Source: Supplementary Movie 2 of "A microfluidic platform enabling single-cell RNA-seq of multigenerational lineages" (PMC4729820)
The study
The authors build a microfluidic chip of hydrodynamic traps to hold and culture single suspension cells, follow them by time-lapse imaging, and later retrieve them for single-cell RNA sequencing. They use L1210 mouse lymphocytic leukaemia cells and primary mouse CD8+ T-cells.

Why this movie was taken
It is part of the basic description of the chip in long-term culture. It shows L1210 cells in part of one trap lane: a serpentine channel with small trapping pockets that it bypasses. One cell is loaded per lane. Medium is perfused through bypass channels beside the lanes, with a slight pressure drop across the traps. The device is kept at 37 °C and fluids are pressurised with 5% CO2. Imaging is by transmitted or reflected white LED light (which is not stated), in greyscale; no fluorescent marker or drug treatment is mentioned. The movie covers 36 hours; the frame interval is not stated, and many frames are duplicates. There is one panel, with no printed clock or scale bar; channels are 17 µm deep.

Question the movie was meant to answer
What happens over time to a single cell loaded in a trap lane, and to the occupancy of the traps?

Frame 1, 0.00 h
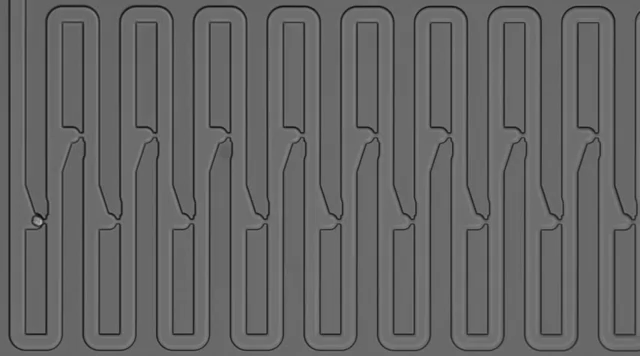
A single L1210 cell, a mouse lymphocytic leukaemia cell, sits alone at the start of its lane, in the mouth of the first trap, and every downstream trap in view is empty, so any cell that appears later in this lane is probably its descendant. L1210 cells grow in suspension, without needing to attach to a substrate, and in ordinary culture they divide roughly every 10 to 12 hours. The rounded, refractile outline fits an intact suspension cell, though one frame cannot show its cell-cycle stage or prove viability.

What holds the cell is flow rather than adhesion. The slight pressure drop pushes medium through the narrow gap at the back of each pocket, and the cell, too wide to pass easily, lodges against it. In traps of this type an occupied pocket resists flow, so more medium takes the serpentine bypass. Perfusion should also bring nutrients and carry away waste, with warmth and CO2 keeping temperature and pH suitable for growth.

The experiment asks whether this founder survives, grows and divides. If it does, one daughter could keep the pocket while the other is swept along the bypass to the next free trap, so that occupancy down the lane would record proliferation. So far there is one founder and no progeny.

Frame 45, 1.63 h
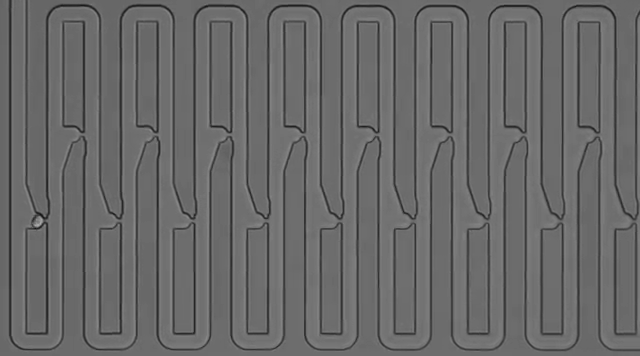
The founder L1210 cell stays undivided in the first pocket for these 1.6 hours, and every downstream trap in view remains empty. It keeps its place and an intact outline in every frame, so the pressure drop holds a non-adherent cell steadily without visibly forcing it through the gap. That is compatible with a living cell, though survival is not yet proven.

For most of the interval the cell is nearly round, but in the last frame it looks slightly oval. That could be the lengthening of a cell in anaphase, or only the flow pressing it against the pocket wall; one frame cannot decide, and no furrow is seen. The cycle stage at loading is unknown, so a short wait without division says little: mass gained in this time would widen a sphere by only a few per cent, too little to read here. No stray cell has entered the visible lane, which keeps the single-founder lineage clean.

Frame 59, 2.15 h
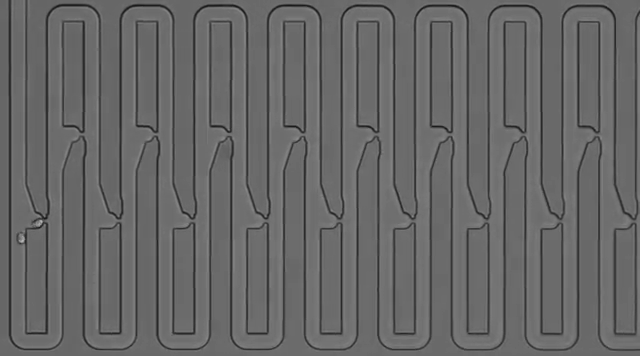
The founder L1210 cell has divided, proving it was alive and able to complete mitosis while held by flow. It is one slightly oval body at 1.63 h, already two bodies pressed together at 1.71 h and two clearly separate ones by 1.78 h, so furrowing took only minutes. Each body is smaller than the founder, as expected when one volume is shared, which argues against a stray cell arriving from upstream. The founder was probably already in G2 or mitosis when loaded.

One daughter keeps the pocket, pressed toward the gap. The other is drawn out, rod-like, and by 1.93 h lies in the bypass about two cell diameters from her sister, still elongated. She is not carried away: from about 2.0 h she rounds up and moves back toward the pocket. A free cell in steady flow should not do that, so a midbody bridge may still tether the sisters, though none is resolved; a change in flow or wall contact could also explain it. All later traps in view remain empty.

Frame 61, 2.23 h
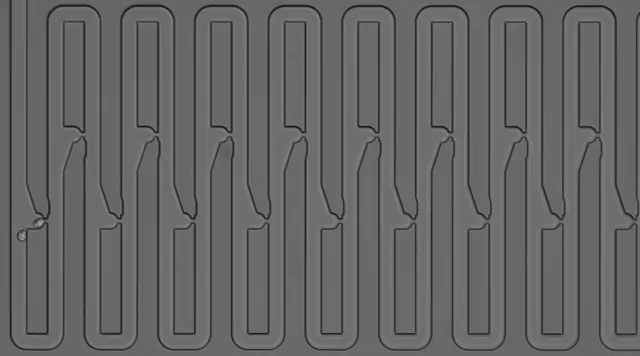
The two daughters are still separate cells held at the first trap, and the bypass daughter has not escaped about 30 minutes after division. She continues to move back toward her sister, by roughly a quarter of a cell width in these few minutes, and now sits rounded beside the corner where the pocket opens into the bypass. The pocket daughter remains lodged against the gap.

This step continues a return that began around 2.0 h and has run in one direction through every frame since. A brief pressure fluctuation would not give that; a tether shortening after being stretched would, and so would a slow change in flow at the pocket mouth. In HeLa cells the midbody bridge is cut roughly an hour after furrowing (PMC9730121), so one could still join this pair. No bridge is resolved, however, and wall contact may help. Both daughters keep intact outlines, and no downstream trap in view has been filled.

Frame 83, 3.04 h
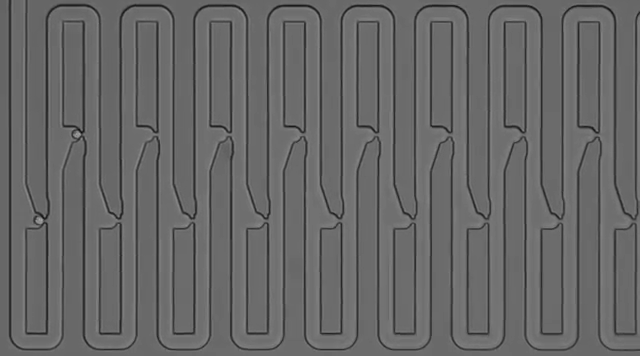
The founder's two daughters have separated, and the one in the bypass has been carried to the second trap, so occupancy rises from one pocket to two through division. She stays rounded beside the corner of the first pocket until 2.52 h, moves up onto its rim close to her sister at 2.60 h, then is gone by 2.67 h with the second pocket filled. Her passage falls between frames, but she vanishes just as the pocket fills, which makes a stray cell unlikely.

About 50 minutes of holding and slow return, followed by release within minutes, fits abscission, the final cutting of a midbody bridge, better than slow drift. The sister left in the first pocket looks rounder and shifts at the same moment, as she might if a pull ended, although sudden detachment from the wall or a pressure change remains possible. Once free, the daughter probably followed the bypass around the occupied pocket. Both cells then stay put and intact through 3.04 h, with the later traps in view empty.

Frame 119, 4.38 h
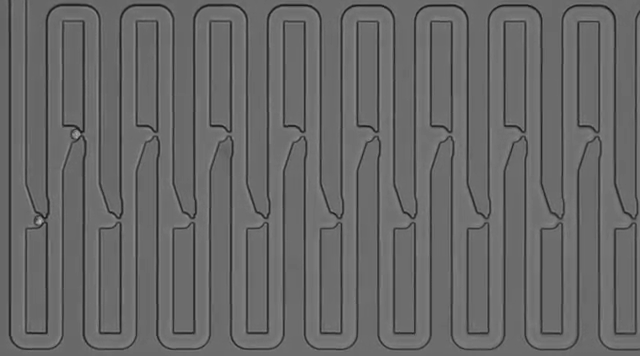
The founder's two daughters stay in the first and second pockets, undivided and with intact outlines, and no new cell appears in the lane. The second pocket therefore holds its cell by flow as steadily as the first, and the sisters now live as independent cells under separate perfusion.

About 2.6 hours after division, each is probably in G1 or entering S phase, rebuilding the mass halved at mitosis. At a typical L1210 growth rate, this 1.3-hour interval would widen a sphere by only 2 to 3 per cent, too little to read here, so growth is neither shown nor excluded. Both interiors look somewhat grainier by the end, but slight focus drift could produce that in both cells at once, so I would not call it a change in state. If the cycle is 10 to 12 hours, their own divisions should come near 12 to 14 h, and the gap between them would show how closely sisters keep time.

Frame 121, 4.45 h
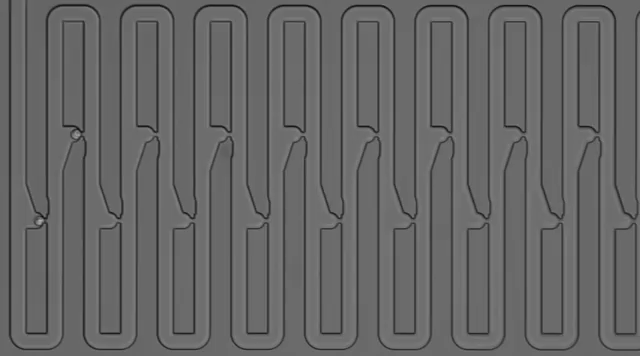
The two daughters did not visibly change over these four minutes: each stays seated against the gap of its own pocket, undivided and with an intact outline, and no other trap in view has gained a cell. That is expected of cells probably in G1 or early S phase, since growth over so short a time would be far too small to see.

The one useful detail is that both interiors now look smoother again, losing some of the grain noted at 4.38 h. Two sisters under separate perfusion are unlikely to reverse an internal change together within minutes, so this strengthens the view that the graininess came from focus or image quality rather than from stress or a change in cell state.

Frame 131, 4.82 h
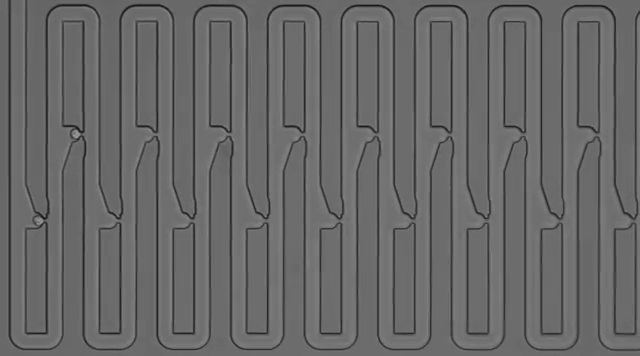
The two daughters did not visibly change over these 22 minutes: each stays rounded against the gap of its own pocket, undivided and with an intact outline, while every later trap in view remains empty. They are now about three hours past their mother's division, so this is what cells probably in G1 or early S phase should look like. At a typical L1210 growth rate, each would widen by less than 1 per cent in this time, well below what can be read here.

Neither daughter shows blebbing, shrinkage or fragmentation, the usual outward signs of apoptosis, so nothing suggests that division in the trap or the trip along the bypass harmed them. An intact outline alone does not prove that they are growing, however; their own divisions would be the real test.

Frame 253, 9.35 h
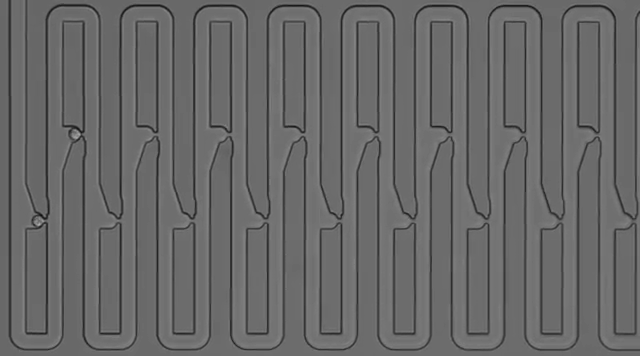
The two daughters are growing through interphase: between about 4.8 and 9.2 h the second-pocket cell widens by about 12 per cent and the first-pocket cell by about 6 per cent, passing through intermediate widths on the way. The centre of a larger sphere should also sit farther from the constriction, as these do. The average lies close to the roughly 10 per cent predicted if volume doubles over an 11-hour cycle, and a shorter cycle would predict somewhat more. Frame-to-frame scatter is about 3 to 5 per cent, so the direction is reliable but the exact rate and the difference between the sisters are not. Sharper, darker outlines suggest that focus contributes a little.

Neither cell has divided, and occupancy remains two, with every later trap in view empty. At about 7.6 hours after their mother's division, they are probably in late S phase or G2. Both remain rounded and intact without blebbing, and the flow still holds them as they enlarge.

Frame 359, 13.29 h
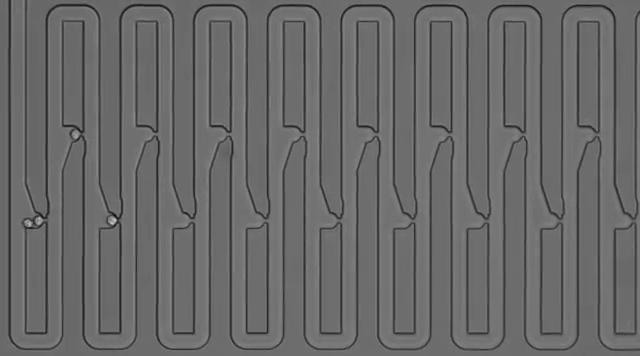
Both daughters have divided, giving four granddaughters of the founder. Each is a single cell at 9.58 h and two bodies at 9.65 h, so both cycles lasted about 7.9 hours and the sisters furrowed within the same five minutes. My forecast of 12 to 14 h was too late. Such close timing fits sisters inheriting similar size and cell-cycle regulators, although their shared environment could contribute. The first pocket's outer daughter stays lobed until about 10.3 h, probably blebbing as she leaves mitosis, and then rounds up, so this irregular outline was not a sign of death.

The second-trap pair stays together until 11.21 h, but by 11.28 h one sister has gone and the third pocket is filled, almost certainly by her, about 1.6 hours after division. Abscission followed by transport along the bypass could explain this, as before. The first-trap pair remains together through 13.29 h, 3.6 hours after division. That is long for a midbody bridge alone, so cell or wall contact, or weak flow into the pocket, may also hold the outer sister. Four cells now occupy three traps, so trap occupancy undercounts the family.

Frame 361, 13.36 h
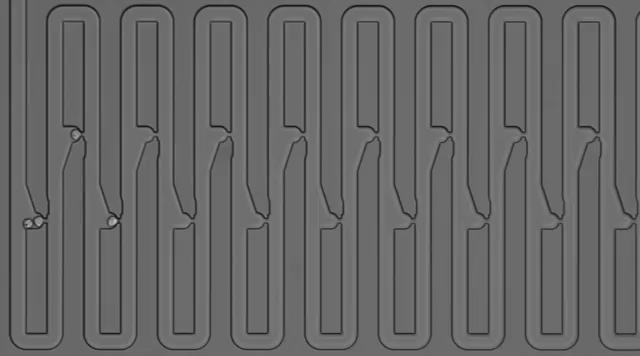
The four granddaughters did not visibly change over these four minutes: two still sit side by side at the first trap, one each holds the second and third pockets, and every later trap in view is empty. All four are rounded and intact, as expected of cells probably in G1 or early S phase, 3.3 to 4 hours after division. Their interiors look slightly different in texture, but together and within minutes, so focus is the likelier cause than a change in cell state.

The outer cell of the first-trap pair keeps its place against her sister, although the founder's outer daughter left the same spot within about 50 minutes of division. The same pocket can therefore hold an extra cell for very different times, which suggests that release depends on chance contacts or the local flow as well as on abscission.

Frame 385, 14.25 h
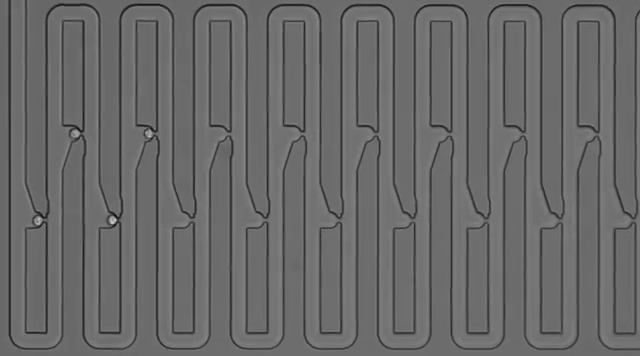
The last paired granddaughters have separated, and the outer cell from the first trap has been carried to the fourth, so all four granddaughters now hold their own pockets and occupancy again matches family size. She is still beside her sister at 14.10 h; by 14.25 h she is gone and the fourth trap is filled, which makes a stray cell unlikely. The transit itself was not caught, but she probably passed the occupied second and third pockets, as expected if a seated cell blocks its gap and diverts flow into the bypass.

She stayed for about 4.1 to 4.9 hours after division, far longer than the founder's outer daughter. From about 13.8 h she looks less round, and by 14.10 h she is clearly elongated away from her sister. That fits flow pulling on a cell still attached to her sister or the wall, though active shape change is possible. A lingering midbody bridge cannot be excluded. No cell divided.

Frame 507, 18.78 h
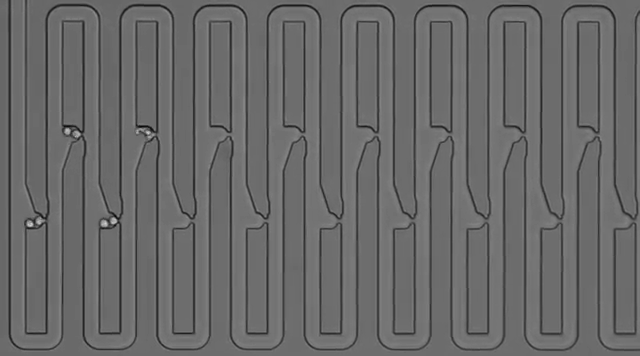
The granddaughters complete the family's third round of division, giving eight cells. Those in the first and second pockets both furrow between 17.15 and 17.22 h, the third between 17.59 and 17.67 h, and the fourth between 18.56 and 18.63 h. The fourth shows two bodies at 18.63 h, then her outer daughter becomes irregular and lobed by 18.78 h. That looks like the blebbed outer daughter of the previous round, so it is probably late cytokinesis under flow, though damage is not yet excluded.

Cycles last about 7.6 hours in the first and second pockets, 8.0 in the third and 9.0 in the fourth. The first-pocket cell therefore divides with her cousin in the second, while her own sister in the fourth trails by 1.4 hours; the second and third pockets' sisters differ by about 0.4. Sisters can drift apart within one cycle. The fourth cell's long stay in the bypass may have contributed, but chance variation would suffice.

The outer daughters have moved toward the bypass, yet none has left. With four traps filled, occupancy again lags behind family size.

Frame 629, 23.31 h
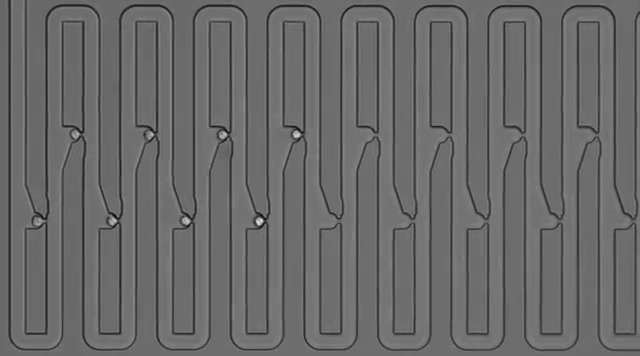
The founder's eight great-granddaughters have all separated and each now holds its own pocket, so occupancy has doubled from four to eight and matches family size again. The lobed outer daughter in the fourth pocket rounds up by about 19.4 h, so she was finishing division rather than dying.

The first and second pockets' outer daughters, born together, leave together: both are in place at 19.00 h, and by 19.08 h both are gone and the fifth and sixth pockets are filled. The third pocket's leaves by 19.67 h and fills the seventh, passing the fourth pocket's pair without dislodging it; the fourth's leaves by 21.08 h as the eighth fills. Stays are about 1.8, 1.8, 2.0 and 2.4 h. The similar delays fit a cell-timed step such as abscission, but two departures within five minutes could also mean a shared flow or pressure change, or the first released cell knocking the second loose. The frames do not show which.

From 21.08 h to 23.31 h all eight stay rounded and undivided, probably in interphase. If cycles remain near 8 h, the next divisions should fall around 24 to 27 h.

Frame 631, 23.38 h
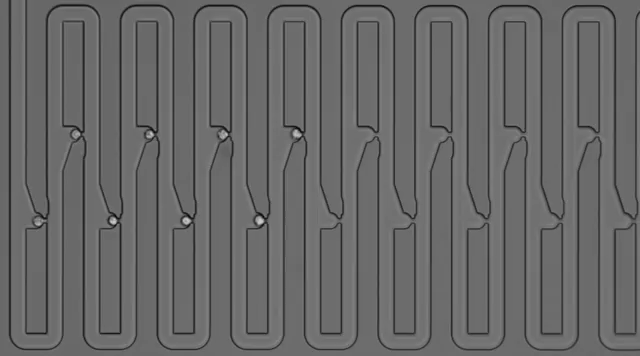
The eight great-granddaughters did not visibly change over these four minutes: each stays rounded, intact and undivided against the gap of its own pocket, and no later trap in view has gained a cell. They are roughly 4.7 to 6.2 hours past their mothers' divisions. If cycles stay near 8 h, most are therefore probably in S phase or G2, and any growth in this time would be far too small to see.

Some cells look slightly rounder and smoother inside, and mitotic rounding would be one reading. But the change appears in several separately held cells at once, which makes a small focus or image-quality shift the likelier cause, and cells in suspension are already nearly round in interphase. No cell shows a furrow, so the fourth round of division has not visibly begun.

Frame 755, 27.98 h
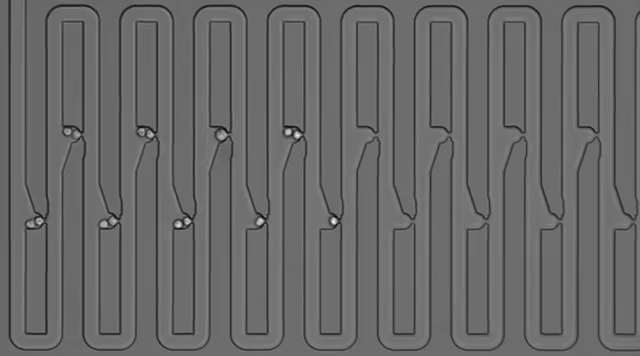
The fourth round of division is almost complete: seven of the eight great-granddaughters have divided, giving 15 cells in nine pockets. All eight are single at 24.90 h. The third, fifth and seventh pockets hold pairs by 25.68 h, the first and eighth by 26.46 h, and the second and fourth by 27.20 h. The forecast of 24 to 27 h largely held.

The sixth pocket's cell is still undivided at 27.98 h, at least 10.7 h after her mother's division, while the third and seventh cells took only about 7 to 8.4 h. She looks enlarged but round and intact, so she is probably growing through a long interphase or nearing mitosis, though arrest is possible. Synchrony is loosening as small timing differences accumulate.

The seventh pocket's outer daughter left between 27.20 and 27.98 h as the ninth filled, passing the occupied eighth. Her 1.5 to 3.1 h stay matches the last generation's delay. The other pairs remain together, so release varies between sisters.

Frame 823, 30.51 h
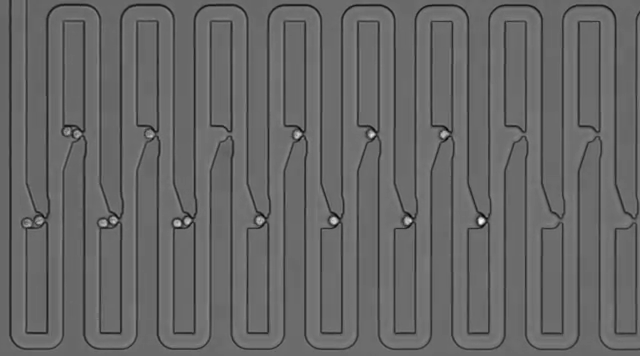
The late great-granddaughter in the sixth pocket furrows between 28.35 and 28.43 h, completing the fourth round at 16 cells. Her cycle lasted about 11.2 h, and she was about 5 per cent wider before division than her cousins had been, so she was slow but still growing rather than arrested.

Her daughters do not follow the usual pattern. By 28.87 h one lies out in the bypass nearly three cell diameters from her seated sister, yet she hangs there for half an hour and drifts back, while the inner sister lifts off the gap from about 29.2 h. A tether between them would explain both. The fourth pocket's outer daughter, freed by 29.32 h, reaches the hanging cell and touches her at 29.39 h; by 29.47 h the visitor and both sisters are gone. At 29.54 h two cells share the eleventh pocket and one holds the twelfth, and by 29.69 h one of the two has moved to the thirteenth. The collision probably swept the pair out, perhaps still joined, though the three cells cannot be told apart on arrival. The sixth pocket stays empty, so pocket position no longer strictly records lineage.

The eighth pocket's outer daughter had already filled the tenth by 28.06 h. Pairs persist in the first, second, third and fifth pockets, some for about 5 h. Sixteen cells occupy twelve traps.

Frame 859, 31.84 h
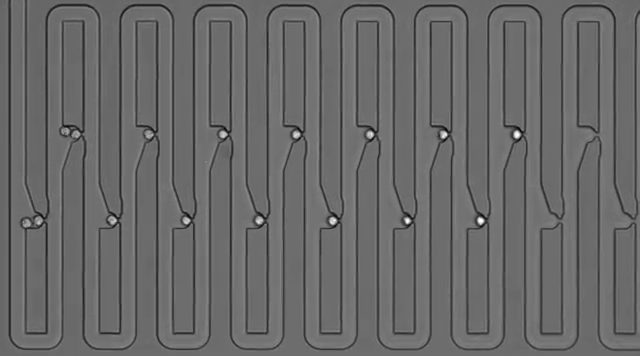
Two more sisters separate, and the sixth pocket, left empty last time, fills again. The fifth pocket's outer daughter leaves between 30.95 and 31.18 h as the sixth fills, so the first open gap downstream still draws flow strongly enough to catch a cell. The third pocket's outer daughter leaves between 31.40 and 31.62 h as the fourteenth fills, having presumably followed the bypass past ten occupied pockets. All 16 cells now sit in fourteen consecutive traps, and only the first and second hold pairs.

These two daughters stayed about 5.3 to 6.7 h after division, which weakens my earlier emphasis on abscission as the timer. Contact with a sister or wall, or weak leak flow, probably contributes, though a persistent bridge cannot be excluded. Both left with neither sister dividing.

No cell divides or loses its intact outline. Most are probably in S phase or G2, so the fifth round might begin around 33 h if cycles stay near 8 h.

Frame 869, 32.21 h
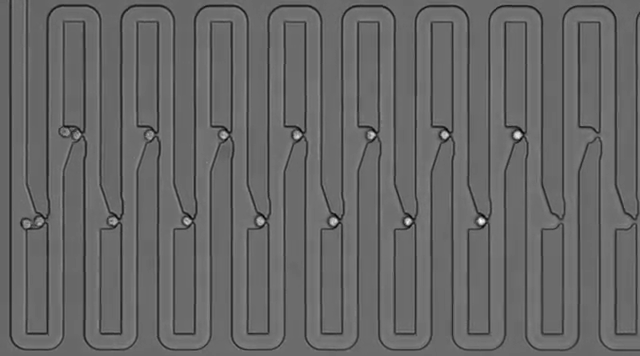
The 16 cells did not visibly change over these 22 minutes: each stays rounded, intact and undivided, and the fourteen filled traps neither gain nor lose a cell. The earliest-born, from the third, fifth and seventh pockets, are now about 6.5 to 7.3 h past their mothers' divisions. They have therefore reached the short end of this family's cycle range and are probably in late S phase or G2. The late sixth-pocket cell's daughters are only 3.4 to 3.8 h old, so the fifth round should be spread over several hours.

The first and second pockets still hold pairs, at least 5 h after division, which adds weight to cell or wall contact holding outer sisters rather than abscission alone. If either inner sister divides before her partner leaves, one pocket would briefly hold three cells. The cells look brighter down the lane, but gradually, across different lineages, so a slight focus tilt is likelier than a difference in state.

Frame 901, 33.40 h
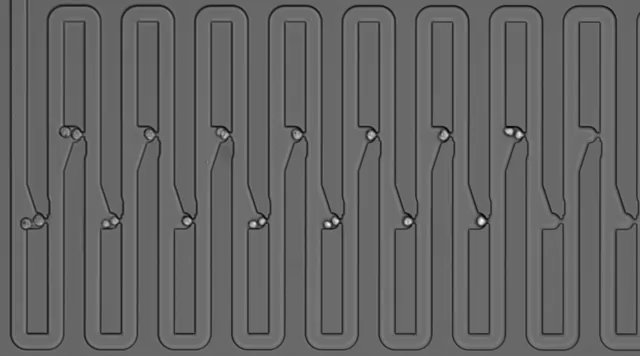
The fifth round of division has begun: five of the 16 great-great-granddaughters have divided or are finishing, giving about 21 cells in the same fourteen traps. The seventh and ninth pockets turn from single cells to pairs between 32.81 and 32.99 h, the third and fourteenth by 33.22 h, and the sixth shows two overlapping bodies by 33.40 h, probably a division just completing. Their cycles lasted about 7.1 to 8.5 h, so the forecast of around 33 h held.

All five belong to the six earliest-born cells; the sixth, in the fifth pocket, is still single. The seventh and ninth pockets held sisters, as did the third and fourteenth, and each couple divided within about 15 minutes. The latter couple sat eleven traps apart, which favours inherited timing over local surroundings, though two couples are few.

No new outer daughter has left, as expected so soon after cytokinesis. The old pairs persist in the first and second pockets, now over 6 h, still undivided.

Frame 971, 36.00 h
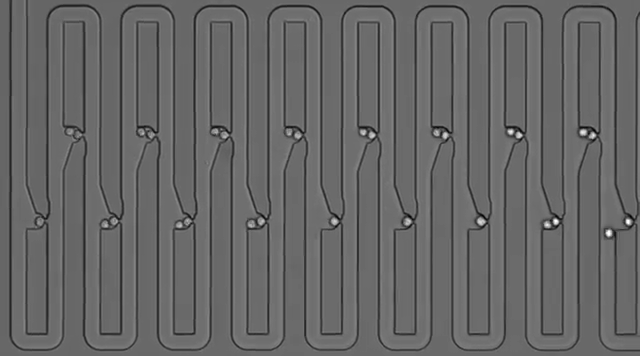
The fifth round of division nearly finishes: 14 of the 16 cells have divided, giving 30 cells, 29 in seventeen pockets and one in the bypass. The eleventh and thirteenth pockets still hold single cells, probably the slow sixth-pocket cell's daughters, about 7.6 h old and so not clearly late.

Both old pairs end, in different ways. In the second pocket the outer sister herself divides by 34.00 h, so three cells crowd the mouth. In the first the inner sister divides by 34.14 h, and the older outer one is pushed into the bypass by 34.22 h. Between 34.29 and 34.37 h she and both newborn cells of the second pocket go. By 34.44 h the fifteenth pocket holds two small cells and the sixteenth one large cell, which divides by 34.66 h. The newborn pair probably travelled still joined, only about 0.4 h after furrowing. Crowding by a dividing sister therefore releases cells too.

The first pocket's new outer daughter slips out at 35.85 h. At 35.93 h she is seen in the bypass just past the sixth pocket, having passed several pairs without dislodging them, while the ninth pocket's outer daughter has already left and the seventeenth has filled. Contact cannot explain this near-coincident release; a shared flow change or chance could. By 36.00 h one cell, probably the first pocket's, lies beside the filled seventeenth trap. Over 36 hours, one founder has filled every trap in view.

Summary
Single L1210 cells are held by flow against narrow gaps, grow without attachment and divide in place. One daughter usually keeps the pocket, while her sister is later carried along the bypass to the next open trap. The founder furrowed by 1.71 h, and her outer daughter filled the second trap by 2.67 h. Four cells existed by 9.65 h, eight by 18.63 h, 16 by 28.43 h and 30 by 36.00 h, with the fifth round nearly complete. Most cycles lasted about 7–9 h (mean 8.0 h in the fifth round), faster than the 10.4 h reported for L1210 in another chip (PMC7850478), and no cell visibly died. Some outer daughters looked lobed for about half an hour after furrowing, then rounded up.

Occupancy lagged behind family size because sisters often shared a pocket: four cells in three traps at 13.36 h, eight in eight at 23.31 h, 15 in nine at 27.98 h. By 36.00 h, 29 cells filled all seventeen traps in view and one lay in the bypass. Release probably combines abscission with collision, crowding and perhaps flow changes; no midbody bridge was resolved.

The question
A single loaded cell survives, divides repeatedly and gives a family that fills the lane trap by trap. The movie answers this clearly at the level of cell number and occupancy: one cell in one trap at 0.00 h, two in two at 4.38 h, four in three at 13.36 h, 15 in nine at 27.98 h and every visible trap filled at 36.00 h. It answers only partly for individual lineages, since most transits fall between frames and parentage is inferred from a cell leaving as a trap fills; when two or three leave together it is ambiguous. Pocket order is not a strict pedigree: the sixth pocket emptied at 29.4 h and refilled at 31.1 h. Traps beyond the view are unknown.

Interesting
1. Sisters often divide together: the founder's daughters furrowed within the same five minutes, as did the third and fourteenth pockets' sisters, eleven traps apart. In the fifth round seven inferred sister pairs differed by 0.46 h on average, against 0.87 h for other pairs. But sisters also start together, and their cycle lengths were not clearly more alike (0.46 against 0.59 h); in the third round one cell matched her cousin while her sister trailed by 1.4 h. Inheritance is suggested, not shown. Test: compare sisters with cousins across many lanes, using a FUCCI reporter.

2. Outer sisters leave about 0.9 to 8 h after division, and departures cluster. Two left within five minutes at 19.0 h; at 29.4 h a passing cell touched a hanging sister just before that pair left; at 34.3 h three cells left after divisions crowded the pockets. At 35.9 h two left almost together without contact. Abscission alone is too simple. Sure of the clustering, unsure of the causes. Test: label midbodies and membranes while logging pressure, then pulse or steady the flow.

3. One great-granddaughter took about 11.2 h to divide, while two cells of her generation took about 7.5 h. She was not visibly small early on, kept growing and was about 5 per cent wider before division than others, so she delayed division rather than growth. Elsewhere L1210 cycles have a long slow tail and resemble their mothers' (PMC7850478), so she may be ordinary variation. Sure of the delay; cause unknown. Test: follow her descendants, measure p21, and sequence slow and fast cousins after retrieval.

